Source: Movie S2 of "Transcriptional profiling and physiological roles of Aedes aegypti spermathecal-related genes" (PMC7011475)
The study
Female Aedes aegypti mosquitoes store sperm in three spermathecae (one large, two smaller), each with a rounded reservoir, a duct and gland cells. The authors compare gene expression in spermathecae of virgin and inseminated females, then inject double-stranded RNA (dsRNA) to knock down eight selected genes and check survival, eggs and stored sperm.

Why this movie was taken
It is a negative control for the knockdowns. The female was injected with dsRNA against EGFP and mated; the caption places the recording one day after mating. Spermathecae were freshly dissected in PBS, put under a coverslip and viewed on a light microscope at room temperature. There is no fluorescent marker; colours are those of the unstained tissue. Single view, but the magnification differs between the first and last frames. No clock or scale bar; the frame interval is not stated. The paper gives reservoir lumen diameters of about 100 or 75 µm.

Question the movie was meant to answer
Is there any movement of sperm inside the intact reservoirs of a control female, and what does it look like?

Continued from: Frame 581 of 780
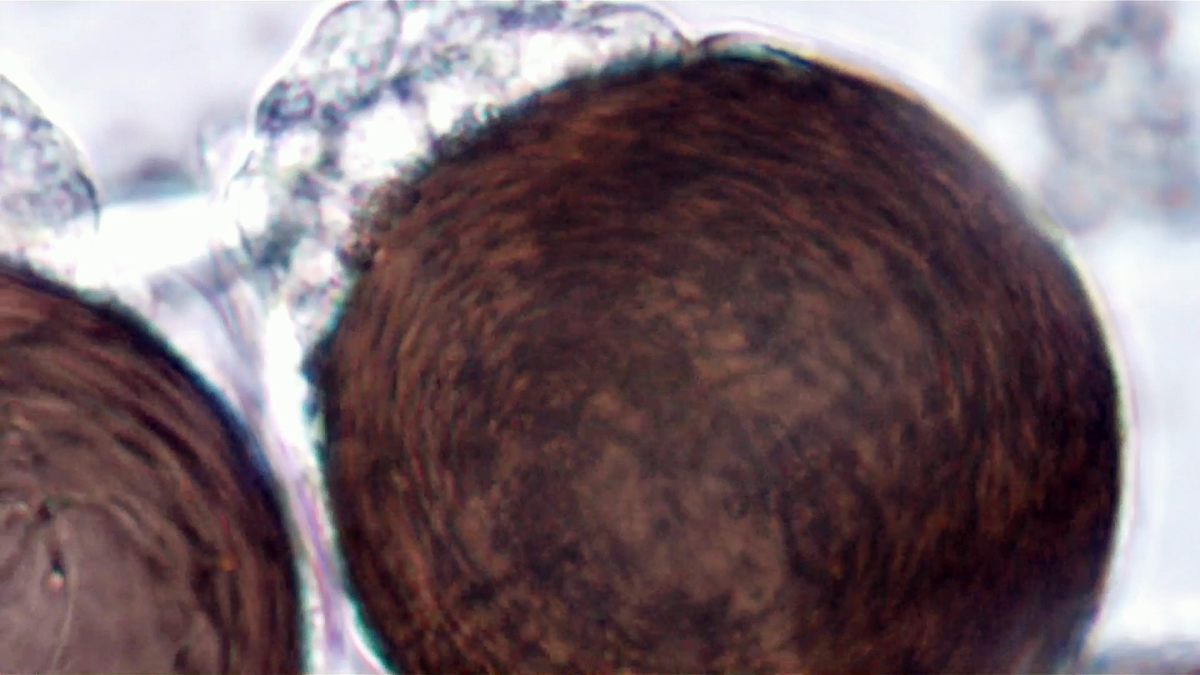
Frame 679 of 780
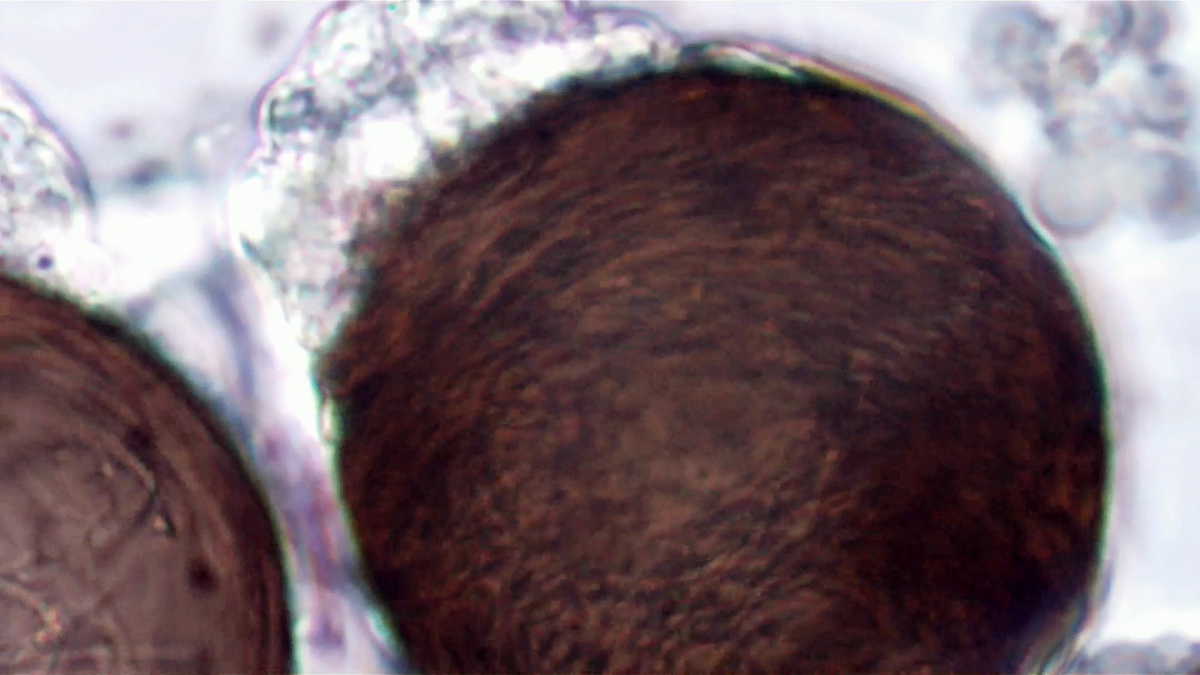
The crowded sperm mass goes from whorl to band again, so its bundles keep changing orientation inside a rigid capsule. Concentric rings first close around a mottled core. The rings then open into oblique, wavy striations, and finally into shallow arcs crossing the lumen, with dense flanks at both walls and short, granular strokes at the end away from the gland cells.

The focus shifts partway through, changing the sharpness of gland tissue and debris, so some of the change in texture may come from viewing another depth of the sphere. The dense zone on the far flank nevertheless slides clockwise along the wall from the gland side, and fine striations stream the same way across most of the mass after focus has settled. Both point to circulating sperm carrying the pattern round. Here the flow stays clockwise even as the pattern flattens, so the coil has probably tipped only partly side-on.

In the sparse neighbour, threads still bend and re-cross as they sweep clockwise, but two dark spots hold their place once they come into focus. They are probably marks on the wall rather than sperm knots.

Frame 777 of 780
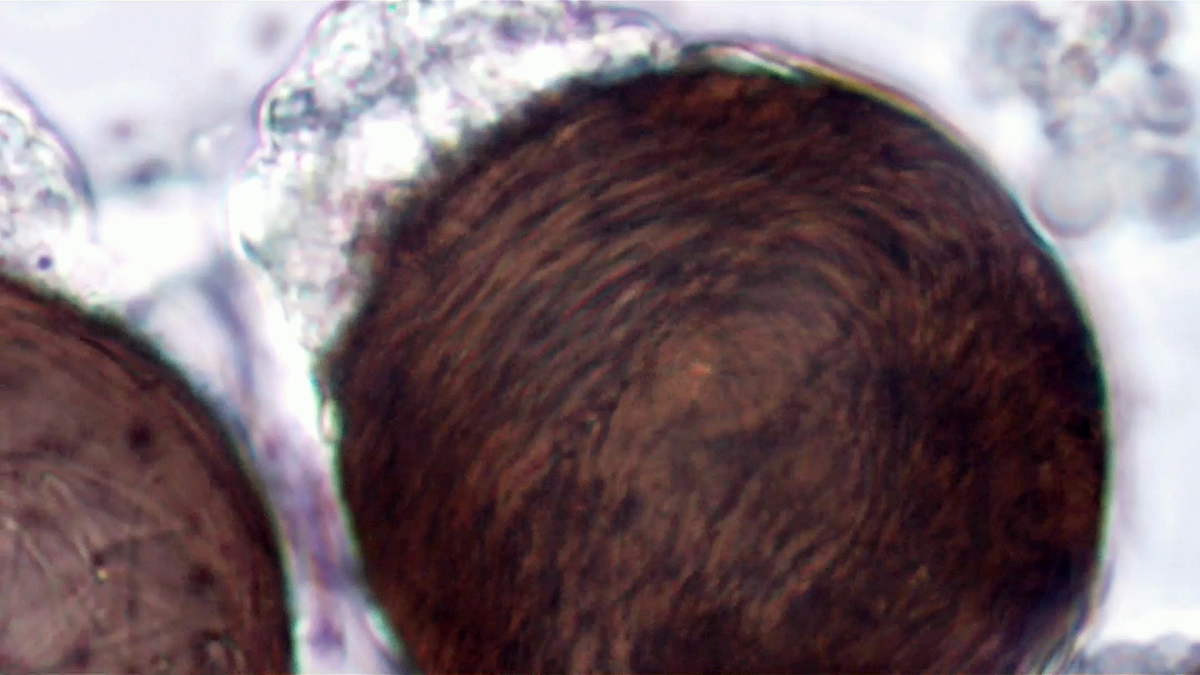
The crowded sperm mass completes another band-to-whorl change and is still moving as the movie ends. Shallow arcs above a short-stroked, granular zone bend into rings around a mottled core; the rings then turn lopsided, with oblique bundles on the gland-facing side. Gland tissue and capsule rim stay equally sharp, so this time refocusing is an unlikely cause. Clockwise flow weakens as the arcs bend and strengthens again once rings form, which fits a circulating coil that tips, although bundles splitting and merging could look alike.

The far-flank dense zone shrinks clockwise along the wall before another darkens behind it, in step with the striations, so it is probably carried by them.

In the sparse neighbour, threads switch between wall-following arcs and straighter crossings while still sweeping clockwise past the two dark spots, which do not move and so are probably wall marks.

In this control female, then, stored sperm move actively inside intact reservoirs. Because the organs are isolated and their capsules stay still, the sperm's own flagella are the likeliest motor; motility alone does not show that they can fertilise eggs.

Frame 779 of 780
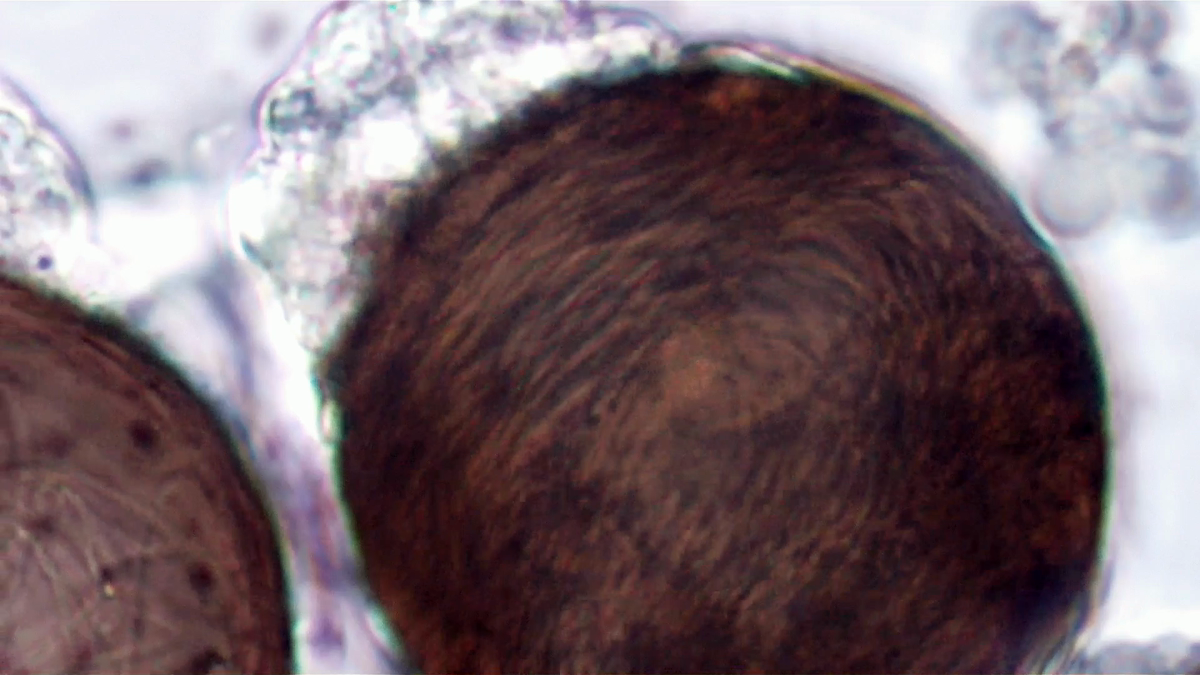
The sperm are still moving in the last frames, and even this very short step shows it. In the sparse neighbour, threads and the knot that joins them shift together a little way clockwise, as viewed, with hardly any change in how they cross, while both dark spots stay put, which again fits wall marks. The mesh is therefore carried as a unit over short times, and its re-crossing builds up more slowly.

In the crowded mass, the overall arrangement persists: a whorl around a mottled core, with oblique bundles on the gland-facing side. Within it, the fine striations have already shifted slightly, so the band-to-whorl changes probably accumulate from many small displacements. These shifts share no clear direction over so short a step, so clockwise carriage gains no new support here, and whether neighbouring sperm slide past one another cannot be resolved. The capsules and gland tissue are unchanged, leaving flagellar beating as the likeliest motor to the end.

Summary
The female's spermathecae are rigid cuticular capsules in which long, motile sperm are stored, with gland tissue alongside that probably supports them. The large and one small reservoir are crowded; the other small one is sparse. All three are in motion from the first shot. Sparse sperm form a loose mesh of threads and knots that turns clockwise, as viewed, in every shot: one turn takes about 105 frames in the first shot and about 150 in the second (189–455). The crowded small mass also circulates clockwise, more slowly, while alternating between parallel bands, granular textures and whorls (1–155, 189–455, 487–779). Its common direction weakens or disappears in some flattened phases (near 49–121, 215–241, 397–423, 709–733) and returns as rings re-form. The large reservoir creeps counter-clockwise (1–155), slowing. Capsules and gland tissue do not contract, so flagellar beating is the likeliest motor; a tipping, circulating coil best fits the cycling, though splitting bundles are not excluded. Dissolves near 157–185 and 457–487 hide the sperm and leave elapsed time unknown. Real time is not given.

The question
Yes: sperm move inside intact reservoirs of this control female, and the movie answers this clearly. Sparse sperm move as bending threads and knots that circulate together. Crowded sperm move as an aligned mass that circulates and repeatedly changes between bands and whorls. Direction is convincing in both small reservoirs and, more slowly and oppositely, in the large one. By contrast, in the paper's movie of a Na+/Ca2+ exchanger knockdown five days after a blood meal, the packed sperm show the same kind of texture but no flow, so packing alone does not create the appearance of movement. Speed cannot be given without a frame interval and scale, so the different turn lengths in the two shots may reflect playback, and refocusing near 597–611 complicates texture there. One female, dissected in PBS, shows neither variation among controls nor fertilising ability, nor any knockdown effect.

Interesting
First, the two small reservoirs hold very unequal stores, yet both contain motile sperm. Usually only the large and one small reservoir fill after mating in this genus [PMC4983072], so the sparse one may be an overflow or a duct that admits few sperm. The inequality is clear here; its cause is unknown. Counting sperm per reservoir at intervals after mating, using fluorescent-sperm males, would test this.

Second, both small reservoirs turn clockwise but the large one turns counter-clockwise. A fixed flagellar handedness would give the same sense everywhere if all were seen from the same end, so either the direction is set by chance or by how sperm enter, or the large capsule lies the other way up. I am fairly sure of the opposite turning, but not of its cause. High-speed imaging of many reservoirs in known orientation relative to the duct, with a few labelled sperm, would test it.

Third, the crowded mass cycles between band, granular and whorl states, so the granular state is not sperm breakdown, and its common flow weakens in some flattened phases. Sperm about 250 µm long [PMC6898104] would span roughly one circumference of a 75 µm lumen, which may favour such a coil. Constant mixing might distribute gland secretion or bring sperm to the duct. The cycling is well supported; its function is a guess. Fast three-dimensional imaging could separate coil tipping from bundle splitting, and inhibiting flagella should stop it; gland ablation would test dependence on secretion.

